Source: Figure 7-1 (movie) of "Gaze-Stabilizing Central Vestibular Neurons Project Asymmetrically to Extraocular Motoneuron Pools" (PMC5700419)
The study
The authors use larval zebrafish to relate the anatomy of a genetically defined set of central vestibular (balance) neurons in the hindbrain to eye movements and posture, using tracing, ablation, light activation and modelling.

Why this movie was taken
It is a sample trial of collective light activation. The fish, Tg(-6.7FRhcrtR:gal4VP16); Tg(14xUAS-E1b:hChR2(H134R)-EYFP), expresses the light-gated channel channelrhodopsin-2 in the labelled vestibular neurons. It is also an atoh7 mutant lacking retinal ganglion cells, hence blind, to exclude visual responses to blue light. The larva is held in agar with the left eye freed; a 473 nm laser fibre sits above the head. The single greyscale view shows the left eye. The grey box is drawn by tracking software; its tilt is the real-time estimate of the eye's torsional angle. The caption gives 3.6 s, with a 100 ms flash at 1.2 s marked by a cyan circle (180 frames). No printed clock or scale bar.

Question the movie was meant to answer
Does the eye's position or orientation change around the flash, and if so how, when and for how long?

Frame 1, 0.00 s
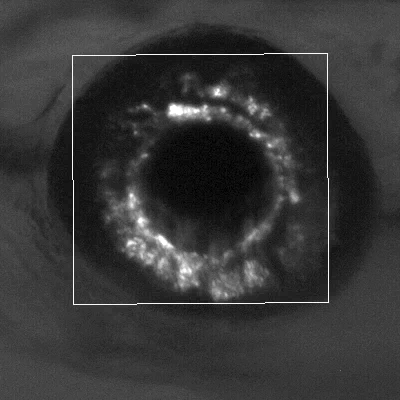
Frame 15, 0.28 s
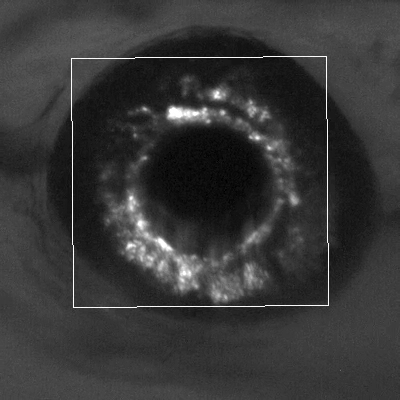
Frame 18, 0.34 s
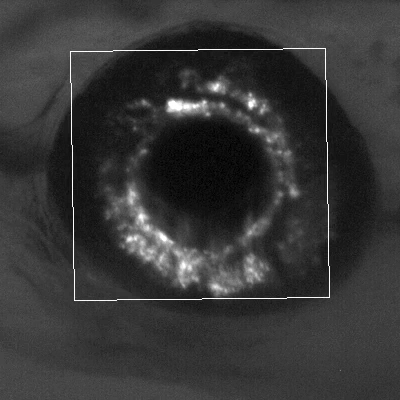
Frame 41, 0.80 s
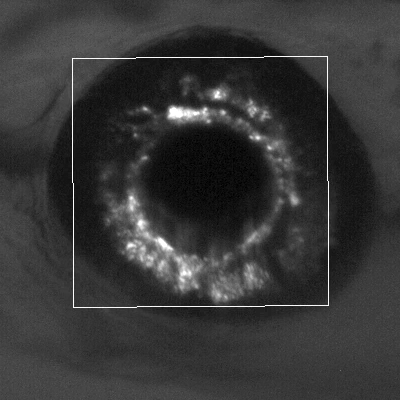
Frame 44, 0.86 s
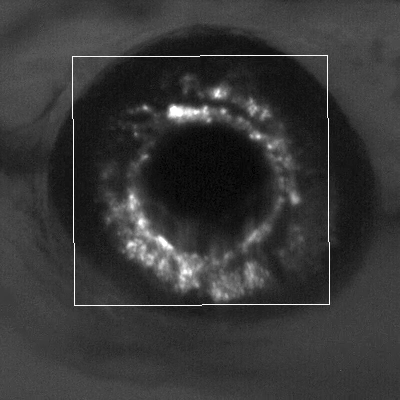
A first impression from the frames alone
The resting position of the globe, not only its roll, appears to shift lastingly after the flash. The summary treats post-flash translation as the ongoing rhythm alone. Comparing matching phases of that rhythm suggests an added step. Both the low points (about 0.28 and 0.80 s versus 1.73, 2.13, 2.59 and 3.50 s) and the tops (0.34 and 0.93 s versus 1.79, 2.17, 2.67, 3.14 and 3.60 s) lie roughly 2% of a pupil diameter nearer the broad reflective iris margin after the flash. The size of each lift is about unchanged. The upper iridophore patch shifts the same way after allowing for the small residual roll, so the offset is not just box geometry. No clear pre-flash trend leads toward it. Inference: the flash may leave a small tonic change in several extraocular muscles, or incompletely recovered orbital tissue, giving a joint residue in roll and position. The estimate is by eye from reduced frames and is only a few pixels.

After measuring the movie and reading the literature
Flash leaves the eye pointing slightly lower
In one trial of one blind fish larva, after a brief light pulse to balance neurons, the iris and pupil stayed about 1.6% of a pupil width lower for about two seconds while the rim of the eyeball did not move down with them, so the eye probably pointed slightly lower and was not shifted in its socket.

What cannot be tested comes first. This is one trial of one fish, with no sham, so neither cause nor repeatability can be shown, and the one other light-activation movie ends with the iris displaced vertically the other way (0 of 1 for direction).

The eye rises abruptly and sinks slowly about twice a second. The first reader saw that, beneath this rhythm, the eye rests lower after the flash. For iris and pupil this is right. In matched phases the iris is lower in 5 of 5 cycles from the flash on than in 2 of 2 before, by 1.98 px over the four later cycles, or 1.6% of a pupil diameter, against 0.28 px between the pre-flash cycles. Four iris sectors, a pupil-edge fit and the authors' tracking box agree in sign. Lift size is little changed.

The claim that the globe itself stays displaced is not borne out. The dark outline follows the rhythm, so it can reveal translation, yet its offset is only -0.1 to -0.35 px in 4 of 4 later cycles; the lower rim, read clear of the box lines, shifts -0.4 to +0.4 px. Good skin patches stay put or move up by up to a pixel. An iris that descends inside a still rim suggests a small downward turn of gaze. Patch flow leans the same way in 5 of 5 cycles, while both the rhythm and an injected 2 px shift are read as translation; but the gain is small and nearly all intervals include zero. I infer about 0.5-0.9 degree of downward gaze beside 1.3-2 degrees of residual roll.

Against this, in the flash cycle the outline fit itself goes down 1.5 px, tissue below the eye moved and did not fully return, and iridophores change brightness as the eye turns. Orbital tissue remains the main rival. Part of the 0.9 px horizontal offset is probably head movement. Which muscles or neurons act is untested.

The first reader's joint residue in roll and position thus partly survives, with 'position' read as gaze direction. The paper plots the lasting roll (Fig 7B), reports no systematic vertical component, and argues that one would reflect uneven drive from the two sides. Persistent horizontal eye-position changes after brief optogenetic perturbation are known. What remains is that in this trial the vertical offset changes little (2.26 to 1.99 px) while roll falls from 4.8 to 1.3 degrees. That needs many trials before it means anything.

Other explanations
(1) Whole-globe shift or unrecovered orbital tissue, about 23%. For: tissue movement below-left not fully recovered; iris scale -0.5%; outline down 1.47 px in the flash cycle. Against: outline near zero in 4 of 4 later cycles; lower rim -0.4 to +0.4 px.
(2) Registration bias from specular reflectance, about 9%. For: residual rises from 1.4 to about 2.8 grey levels, and sectors disagree (1.3 to 2.6 px). Against: four sectors, pupil-edge fit and the authors' box agree in sign, although all depend on the same bright ring.
(3) Head drift, about 5% for the vertical part. Against: skin moves slightly up or not at all. For the horizontal part: about -0.6 px on the left and top skin.
(4) Geometry of residual roll, about 1%. Against: offset 2.26 to 1.99 px while roll goes from -4.8 to -1.3 deg across the same cycles.
(5) Chance gaze shift or altered rhythm, about 2%. Intervals 29, 21 before; 22, 19, 25, 23, 22 after. Onset is in the flash cycle, but one trial cannot exclude coincidence.

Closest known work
Nearest, opened: PMC5700419 (source). Same: the movie, lasting torsion plotted, and the circuit reason for a possible vertical component. Different: it denies a systematic vertical component across fish and does not describe this trial's residue. Left as new: only that this one trial carries a small lasting vertical offset.
PMC3937552 (opened, passages): optogenetic perturbation of the larval zebrafish oculomotor integrator gives persistent eye-position changes after brief stimulation; differs in being horizontal and in integrator neurons.
PMC5606998 (opened, passages): trapping utricular otoliths rolls both eyes (vertical gaze); no post-pulse offset in the passages read.
PMC2660417 (not opened, abstract only): step responses of passive primate eye muscle. PMC13091498, PMC10089979 (not opened, abstracts only): vertical eye movements and gaze-stabilising neurons in larval zebrafish.

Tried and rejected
Skin registration over large patches was inconsistent in weakly textured or eye-adjacent areas; replaced by cycle-averaged patches with correlations. The UR patch (r 0.36-0.95) and below-left patches (r 0.76-0.99) are not used as fixed marks. A threshold crossing for the lower rim crashed; template shifts with box lines masked gave -0.8 to -1.4 px, while rows below the box only gave -0.42 to +0.39 px. I use the latter and withdraw the statement that the rim rises clearly. Sphere rotation plus free translation is too degenerate to use. No duplicate frames and no brightness step in large skin or pupil areas beyond a small rise of about 1 grey level below-left. Tying the offset to roll failed because the time courses differ.

